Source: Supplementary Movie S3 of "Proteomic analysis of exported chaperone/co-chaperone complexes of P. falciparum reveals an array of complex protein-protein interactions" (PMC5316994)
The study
The authors use crosslinking, immunoprecipitation and mass spectrometry to find proteins in complexes with an exported parasite Hsp70 (PfHsp70x) and an exported Hsp40 (PFE55), then examine where some candidates are located in infected human red blood cells.

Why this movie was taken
PfGEXP18, one candidate, is predicted to be exported into the host cell, but its exact location was unknown and no specific antibody was available. The authors made 3D7 parasites carrying a plasmid for full-length PfGEXP18 with GFP at its C-terminus. The movie shows live imaging of this line inside a human red blood cell. It is a single greyscale panel; brightness is taken to be GFP fluorescence. The methods name a Zeiss Axio Observer epifluorescence microscope. The file has 369 frames of 110 x 110 pixels. Frame interval, duration, scale and parasite stage are not stated for the movie, and nothing is labelled in the frames.

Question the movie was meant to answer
How is the GFP-tagged protein distributed in the living infected cell, and does that distribution change over time?

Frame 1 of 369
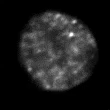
PfGEXP18-GFP appears to have reached the host compartment of this infected red blood cell, where it is gathered unevenly into foci over a weaker, patchy background. The signal fills a rounded outline that is probably the whole erythrocyte, with one very intense focus, several dimmer ones, some of them close to the cell edge, and darker patches between.

A mature red cell has no secretory system of its own, so the parasite, enclosed in its parasitophorous vacuole, must build one. Other work shows that many exported proteins are unfolded and threaded through the PTEX translocon in the vacuole membrane, then refolded in the host cytosol. Exported PfHsp70x and Hsp40s such as PFE55 are found in J-dots, small mobile structures thought to help handle that cargo; Maurer's clefts are separate membrane sorting stations, which become tethered as the parasite matures.

The foci could therefore be J-dots, which would fit a PfHsp70x/PFE55 partner, but clefts, other vesicles or aggregates of tagged protein are not excluded without a second marker. No parasite body stands out clearly, and the dark central area could be parasite, food vacuole or simply less protein. Whether the foci roam or stay anchored is what the coming frames test.

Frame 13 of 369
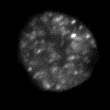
PfGEXP18-GFP behaves as at least two populations in the host cell: a few confined foci, and dimmer material that rearranges around them. The brightest focus jitters and ends less than its own width from where it began, and two foci at opposite edges of the cell, plus one deeper inside, hold their places. Between them, weaker spots appear, blur into streaks or fade within a few frames, and one becomes distinct near the cell edge. The cell outline stays still, so this is not whole-cell drift.

The mobile signal probably comes from small particles diffusing through the haemoglobin-rich cytosol and passing in and out of focus, too fast to follow individually here. That would suit J-dots. The steadier foci may be tethered to membrane or skeleton, as mature Maurer's clefts are, or be larger, slower assemblies; without a second marker or frame interval, neither identity is settled. The darker central region persists, so something there probably excludes the protein.

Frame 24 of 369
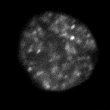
The PfGEXP18-GFP foci are not all held equally: one near the cell edge creeps inward by about its own width, in small steps of mostly the same direction, while the brightest focus below it shifts only about half its width. The gap between them narrows, so they are not fixed to each other. A focus at the opposite edge and one deeper inside stay put, ruling out cell drift.

The creeping focus could be a larger particle diffusing slowly through crowded cytosol, or one on a loose tether; so short a run does not show directed transport, and mature red cells lack microtubules. The dimmer pool is much faster: beside the brightest focus, a diffuse patch sharpens into a compact spot, then spreads again, probably small particles entering and leaving focus rather than assembling. This range of mobilities leaves J-dots plausible but unproven.

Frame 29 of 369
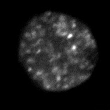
A second strong PfGEXP18-GFP focus emerges deeper in the host cell than the brightest one. A broad, dim patch gives way over about five frames to a compact spot that rivals the brightest focus, shifting slightly toward the cell edge as it sharpens. The surrounding haze thins as the spot brightens, so a particle is probably rising into focus from above or below, although clustering of smaller particles would look similar in one plane. New protein synthesis or export is an unlikely source for one spot if frames are seconds or less apart, but the interval is unknown.

The edge focus that had crept inward now moves slightly back outward and dims, which weakens directed transport and favours diffusion or a loose tether. The brightest focus shifts by about half its width and elongates, perhaps by tumbling, by motion during exposure or by overlap with a neighbour. The focus at the opposite edge and the one deeper inside again stay put, so restrained and mobile populations persist together.

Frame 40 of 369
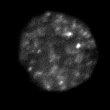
The newly emerged PfGEXP18-GFP focus behaves as a lasting particle that wanders. It stays compact and bright throughout, which weakens the idea of a passing cluster of small particles, and ends about its own width closer to the cell edge. Its path bends: a quick step outward, a drift toward the brightest focus, then a retreat. The brightest focus moves out and back over a similar range, so the gap between them narrows and reopens without fusion, as expected for separate particles diffusing in crowded cytosol or on loose tethers. Its late elongation probably reflects overlap with a neighbour.

Near the opposite margin, a spot fades into haze, then a streak, and a compact spot reappears farther toward the edge; whether it is the same particle cannot be told. The focus at the far edge and the one deeper inside remain in place, though both flicker. Restraint is therefore local, and brightness does not predict it: the two strongest foci roam more than these dimmer ones.

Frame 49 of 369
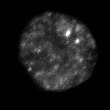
The brightest PfGEXP18-GFP focus briefly loses its compact form and then regains it. From an elongated spot with a dim inward tail, it spreads into several dimmer lobes by frame 45, then condenses until it is again a single strong spot, now elongated along a different axis and little displaced. Several small particles passing through one spot, or an elongated body tilting out of focus, would explain this more simply than true break-up and reassembly. A faint band toward a spot nearer the cell edge lasts only a frame or two, so it is weak evidence for a membrane connection.

The other strong focus stays compact, moving about its own width toward the brightest one, mostly before frame 45, then nearly stalling. The gap narrows without fusion, consistent with slow diffusion or loose tethering. Near the margin, a distinct spot dissolves into haze within a few frames, while the far-edge focus and the dimmer one deeper inside remain anchored. Restrained and mobile populations thus still coexist.

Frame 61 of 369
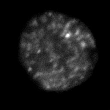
The second strong PfGEXP18-GFP focus reverses course, wandering away from the brightest one and toward the cell edge by about one and a half of its widths before stalling. Such a reversal fits diffusion or a loose tether better than directed transport. It dims, recovers at frame 55, then dims and broadens again; because the brightness returns in between, movement out of focus is more likely than bleaching or loss of protein. The brightest focus drifts outward until frame 55, then steps back quickly between frames 57 and 59 to just inside its starting place, so each moves on its own path and the gap widens by nearly half.

Fainter material forms a curved band from beside the brightest focus toward the margin in frames 59 and 61, its shape shifting. This could be small particles blurred or briefly aligned, or protein on a membrane tubule; a membrane marker would be needed to tell. The far-edge focus and the deeper one still hold their places, so restraint there is lasting.

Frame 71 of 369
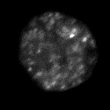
The second strong PfGEXP18-GFP focus regains its compact, bright form by frame 71 after staying diffuse until about frame 66. This supports the earlier reading that it had left focus rather than bleached. It ends about its own width farther along the cell margin. The brightest focus edges inward, then from frame 66 steps outward by roughly its own width, approaching a dimmer neighbour that drifts inward. The pair look joined as a rod at frame 69, but are distinct lobes again at frame 71, so overlap or brief contact is likelier than fusion.

The curved band toward the margin breaks up by frame 63 and is nearly gone at frame 64, which favours transiently aligned particles over a stable membrane tubule. Haze beside the brightest focus keeps changing shape, probably from small, fast particles.

The far-edge focus and the deeper one remain in place. Spots near the far-edge focus and farther along the margin also persist, suggesting more restrained sites.

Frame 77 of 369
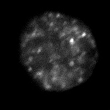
The two strongest PfGEXP18-GFP foci again move independently, and at different times. The one near the margin goes first, stepping about its own width along the cell edge by frame 73 and then nearly stalling. The brightest hardly moves until frame 75, then steps inward by a similar distance. Their gap ends almost unchanged, but the staggered steps argue against a rigid link. Such pauses and short steps fit diffusion through crowded cytosol or a loose tether.

The brightest focus also leaves behind the dimmer neighbour it had seemed to join, which supports overlap or brief contact rather than fusion. A faint strand between the two strong foci at frame 77 is too brief to show a connection.

Deeper in the cell, a rounded spot becomes distinct around frame 74 and persists, probably a slower particle entering focus, though local clustering is possible. The far-edge focus and the dimmer deep one stay put, as does another marginal spot, so restraint occurs at several sites around the cell.

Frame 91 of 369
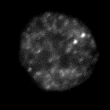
The brightest PfGEXP18-GFP focus reverses direction while its strong neighbour near the margin only jitters. It drifts inward by less than its own width until frame 82, then turns and travels about one and a half widths outward, most quickly up to frame 86. The gap first widens, then closes to about two-thirds of its maximum, yet the two remain separate. This turn fits diffusion or a loose tether; the outward run is too short to indicate directed transport. The faint strand between them at frame 77 is absent by frame 79, making a stable connection less likely.

The rounded deep spot elongates and dims by frame 79 and is lost by frame 82, so it was probably a mobile particle crossing the focal plane. Dimmer patches keep reshaping around it. The far-edge focus and the dim deeper one hold their places, as does a spot farther along the margin, so local restraint outlasts this turnover.

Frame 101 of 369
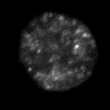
The two strong PfGEXP18-GFP foci lose and regain their compact form independently. The marginal one broadens and dims by frame 93, while the inner one, the previously brightest, stays sharp. The inner one then stretches into a streak at frame 96 and is compact again by frame 99, when the marginal focus also recovers in almost the same place. Because the far-edge focus stays sharp throughout, a whole-cell focus shift is unlikely; each particle probably moves in depth, or tilts, on its own. The marginal focus's recovery again argues against bleaching or disassembly.

Most of the inner focus's travel follows the streak: it moves about its own width away from its partner, so the gap that had closed reopens by roughly 40%. This keeps contact or fusion unlikely and fits slow diffusion or loose tethering.

Beside the marginal focus, haze resolves into a separate spot by frame 99, probably from the mobile pool. The deep foci and the marginal spots noted earlier hold their places, so local restraint persists.

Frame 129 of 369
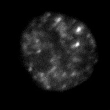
The two strong PfGEXP18-GFP foci swap rank, which probably reflects their depth and overlap with other particles more than any change in protein content. The marginal focus is moderate at frame 106 and by frame 110 outshines everything else, beside a dimmer lobe, so it may have risen into focus or overlapped a neighbour. It dims and broadens from about frame 121, then recovers by 127–129. The inner focus becomes a chain of dim lobes at frame 106, is compact at 115, diffuse at 120 and sharp again by 124. Such repeated recovery favours motion in depth or passing particles over break-up, although identity across these gaps is not certain.

The marginal focus travels nearly two widths, inward first and then mostly along the edge; the inner one wanders less, and their gap ends nearly unchanged. Mobile material comes and goes beside the deep restrained focus, touching it at frames 108–110 and standing next to it as a brighter spot at 122–124, while that focus, a dim spot nearer the cell centre, the far-edge focus and another marginal spot stay put. Restrained sites are therefore encountered by mobile particles without being displaced.

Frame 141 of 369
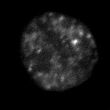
The two strong PfGEXP18-GFP foci come closer, and the inner one regains the lead. It dims and rounds up at frame 131, is compact and bright by 133, then moves away from its start by rather less than its own width, mostly after 137. The marginal focus slides about its own width along the edge and fades from 137, clearly dim by 141. The gap shrinks by almost a third, but they stay separate. A spot beside it at the margin sharpens as it fades without moving, so the focus is probably leaving the focal plane rather than passing protein across.

The faster pool keeps turning over. A strong spot farther along this margin dissolves into haze by 133–135, and a short rod at the border of the dark region shrinks to a compact spot by 133 before losing definition, perhaps an elongated particle tumbling.

The far-edge focus and the deep restrained focus stay put, although a brief neighbour appears beside the far-edge one around frames 130–138. The mobile spots that had gathered near the deep focus blur into haze by about 140, as expected for visitors rather than anchored bodies.

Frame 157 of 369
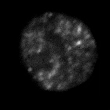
The marginal PfGEXP18-GFP focus recovers, as expected if its fading by frame 141 was movement out of focus rather than loss of protein. It brightens from frame 146, steps along the edge by rather less than its own width by 149, then nearly stalls, alternating between compact and elongated. The inner focus edges outward by a similar distance. Their gap widens by about a quarter, reversing the earlier approach, so both still look like slow diffusers or particles on loose tethers.

A small spot appears on the inner focus's deeper side at frame 146, is sharp and well separated at 149, then blurs. It was probably a mobile particle passing by, though release from the focus is not excluded.

Deeper in the cell, a broad patch narrows by frame 157 into a curved band beside a dark region. Particles may be crowding around an excluded volume, perhaps the parasite, but a membrane-bound pool is possible. The far-edge focus and remaining deep focus stay anchored.

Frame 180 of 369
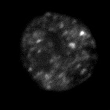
A mobile PfGEXP18-GFP particle visits the restrained deep focus and leaves again. It stands about two widths away at frame 160, closes in by 162, overlaps the anchored focus as a short rod at 163–167, shows as a second lobe by 169–172, and is about two widths away again from 174. Only the visitor moves, and it arrives before it departs, so passing contact or brief docking is likelier than an anchored body splitting or releasing material.

The inner strong focus breaks into dim lobes at frame 165, recovers, and wanders inward by more than its own width to a dimmer neighbour. They touch at 172, are distinct at 176 and overlap again at 180, so fusion is unproven. The marginal focus slides about a width along the edge and becomes the brightest from 176. The cell as a whole has by now lost over a third of its starting signal in a smooth decline, as gradual bleaching would produce, so this focus is probably gaining through depth or overlap.

The curved band loosens by about frame 165, but signal along it stays well above the cell average while the dark region beside it persists. Part of the band therefore probably marks a lasting border around an excluded volume. The far-edge focus stays anchored.

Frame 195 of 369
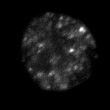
The inner strong PfGEXP18-GFP focus separates from the dimmer neighbour it overlapped at frame 180, so that contact was not lasting fusion. They form two unequal lobes by frame 183. The brighter one moves about its own width deeper into the cell, mostly before frame 187, then only jitters, while the other fades into haze, probably leaving focus. The marginal focus edges outward by less than its width. It dims at frames 185–187 above a diffuse inward band, then recovers from frame 190 as that band weakens; motion in depth amid small particles is likelier than protein leaving and returning. The gap between the two strong foci widens by roughly half.

The particle that had left the restrained deep focus returns partway, mainly between frames 185 and 190, then lingers without merging. This could be a random return, a loose tether or confinement in a small region; directed release now looks less likely. The restrained deep focus and the far-edge focus stay put.

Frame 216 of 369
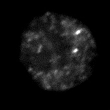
The two strongest PfGEXP18-GFP foci close on each other by about a fifth, but by unrelated moves. The inner one shifts little until frame 205, then hops rather less than its own width toward the margin by 209 and soon after slips toward its partner. The marginal focus creeps inward by a similar distance. It dims at frames 199–202 and is intense again by 209; so quick a recovery points to motion in depth, because bleaching only lowers signal.

A smaller particle near the margin sharpens beside the marginal focus by frame 209, fades to a streak at 213, and leaves the focus elongated on that side at 216. Overlap or brief contact is likely; earlier partners separated, so fusion needs more evidence.

The mobile particle comes back onto the restrained deep focus. Two lobes at frame 195 become one compact, brighter spot by 201, a rod by 207, two lobes nearly two widths apart at 209–211, and a rod again at 216. The anchored lobe keeps its position whenever the two are resolved, so a particle meeting a held one fits better than a single tilting body, though a loose link between them is possible. The far-edge focus stays put, so restraint there persists.

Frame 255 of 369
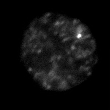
The two strong PfGEXP18-GFP foci approach again, in separate phases, while the inner one fades. Their gap narrows by about a quarter by frame 223, mainly as the marginal focus slips inward, then changes little until 235. It shrinks to roughly 60% of its starting width by 249 and partly reopens by 255, without contact. This stop-and-start motion still fits slow diffusion or loose tethering.

The marginal focus blurs at frame 235 but is very intense by 255, whereas the inner one weakens from 242 to a faint spot. The cell's total signal has fallen smoothly to about half its starting level, so gradual bleaching is probably under way everywhere; it cannot account for one focus brightening as the other fades. The inner particle has probably left focus, although loss of protein is possible until it recovers. A ring-like haze at 249 and streaks at 255 are brief, as fast particles would be.

In the deep pair, the rod gives way by frame 223 to one spot at the anchored position. That favours a held particle losing a mobile neighbour over a rod pivoting on one end. The far-edge focus is still anchored.

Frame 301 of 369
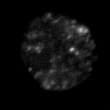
The inner PfGEXP18-GFP focus recovers, so its fading by frame 255 was probably movement out of focus rather than loss of protein. It sharpens from frame 270, is briefly two-lobed at 286 and is the brightest compact spot at 293 and 301, having wandered only about its own width. At 301 a dimmer particle lies beside it, separately resolved.

The marginal focus meanwhile gives way to a broad patch between frames 270 and 278, then a streak with haze, and finally unequal lobes closer to the cell edge. It may have left focus among other particles, but its compact form has not returned by 301, so loosening of a cluster is possible and its identity is uncertain. General bleaching cannot explain opposite changes in the two.

By frame 286 the restrained deep focus again has a brighter neighbour, while it keeps its own position. This favours a held particle visited by mobile ones over a pivoting rod. The far-edge focus remains anchored.

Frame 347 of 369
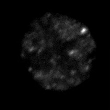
The marginal PfGEXP18-GFP focus regains its compact form, so the loosening I raised at frame 301 now looks less likely than a particle leaving focus. It is diffuse at frame 309 but sharp by 316, with a tail that resolves into a dimmer outer spot at 324. By 332 the two overlap as one intense focus, which then edges outward by less than its width. Docking or fusion is possible, but earlier pairs separated again. The focus is this intense while the cell as a whole has faded to little more than a third of its starting signal, probably by gradual bleaching, so good focus, overlap or a replacement particle must be offsetting that loss here.

The inner focus dims and wanders more than its own width away from its partner by 332, widening the gap by about a quarter. A second spot becomes clear beside it, they pair at 339, and a blurred, elongated signal remains at 347, so which particle is which is uncertain.

The restrained deep focus holds its place while its brighter neighbour moves off along one side, again suggesting a held particle with mobile visitors. The far-edge focus remains anchored.

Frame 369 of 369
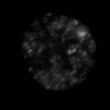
The blurred inner PfGEXP18-GFP signal at frame 347 now resolves as two particles. It is a single compact spot at frame 354, becomes a rod by 358, and splits into two well-separated foci by 362. These stay apart at 365, then close to about half that gap by 369, still distinct. Parting and returning fits independent diffusion or a loose link better than fusion.

The marginal focus remains intense until frame 358, then abruptly broadens and dims, shifting about half its width inward. It partly recovers at 365 but is diffuse at the end. Leaving focus is likely, given earlier recoveries, although loosening of a cluster remains possible. A further bright spot emerges near the margin around frame 350 and moves more than its own width along it by 363, so the mobile population is still active. The far-edge focus, the restrained deep focus and a few marginal spots hold their places.

Over the movie, the protein therefore keeps a punctate host-cell distribution while its mobile particles rearrange and the whole cell fades to about a third. Wandering foci are compatible with J-dots, and anchored ones perhaps with Maurer's clefts. Because clefts also move by Brownian motion in young stages before becoming stationary (PMC13259744), mobility alone cannot settle either identity; markers are needed.

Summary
PfGEXP18-GFP appears to be exported into the host red cell, where it forms foci over a weaker, patchy background. From other work, exported proteins generally unfold, cross the vacuole membrane through PTEX and refold in the host cytosol (PMC5099922), where PfHsp70x and PFE55 reside in J-dots, described as highly mobile (PMC9470956).

Three mobility classes appear. A far-edge focus, a deep focus and a few marginal spots keep their positions to about a quarter of a focus width or better. Two strong foci, one present at frame 1 and one emerging by frame 29, wander with pauses and reversals. Their mean squared displacement grows almost in proportion to elapsed time over about 30 frames (to roughly one and a half widths), as in diffusion, then more slowly, so they may be confined to part of the cell; identity through dim periods is assumed. Fainter material forms spots, streaks and haze within a few frames, probably as small particles cross the focal plane. Strong foci repeatedly dim and recover (frames 91–101, 129–157, 255–301), and pairs touch and separate (176–195, 354–362).

Total cell signal falls smoothly to about a third of its starting value. Gradual bleaching is the likely cause, but it cannot explain the reversible changes. The frame interval is unknown, so no speeds follow.

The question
The movie answers it partly. The tagged protein is distributed unevenly, as foci of differing brightness across what is probably the host cytosol, and this punctate pattern persists (frames 1, 101, 195, 369). The arrangement does change: strong foci shift between frames 1, 49, 101 and 195, while the far-edge and deep foci stay put in the same frames, excluding cell drift. No lasting relocation from one compartment to another is evident.

The mobile foci are compatible with J-dots, which would fit a PfHsp70x/PFE55 partner. Maurer's clefts also move by Brownian motion in young stages and become stationary later (PMC13259744), so with the stage unknown, movement alone does not identify J-dots. Without a second marker, a parasite outline or a time scale, both identities remain unproven.

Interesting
1. Restrained and mobile foci carry the same protein. Anchored ones might be Maurer's clefts or particles docked at the membrane skeleton. Restraint is well supported; identity is not. Image with a cleft marker such as REX1 or MAHRP1 and a J-dot marker, and track foci in three dimensions.

2. The restrained deep focus repeatedly gains and loses a neighbour (frames 108–124, 160–174, 195–219, 282–347). At 160–174 the particle can be seen to arrive, overlap and leave. Mobile particles may deliver cargo there, or simply pass by. I am fairly confident of the encounters, but not of any exchange. Fast two-colour tracking, or photoactivating one particle and looking for transfer, would test this.

3. A rounded dark region about a quarter of the cell's width persists throughout, bordered by a curved band of stronger signal. The restrained deep focus and a dim restrained spot near the cell centre lie on its border. It is a good candidate for the parasite or its food vacuole, and the foci on its border could be held at or near the vacuole membrane; confidence is low. A second, less sharply bounded dark area nearer the cell centre, and an indentation at one margin that varies in depth, might instead be thinner parts of the cell. Brightfield, a DNA stain, a vacuole-membrane marker and z-stacks would distinguish exclusion from thickness.

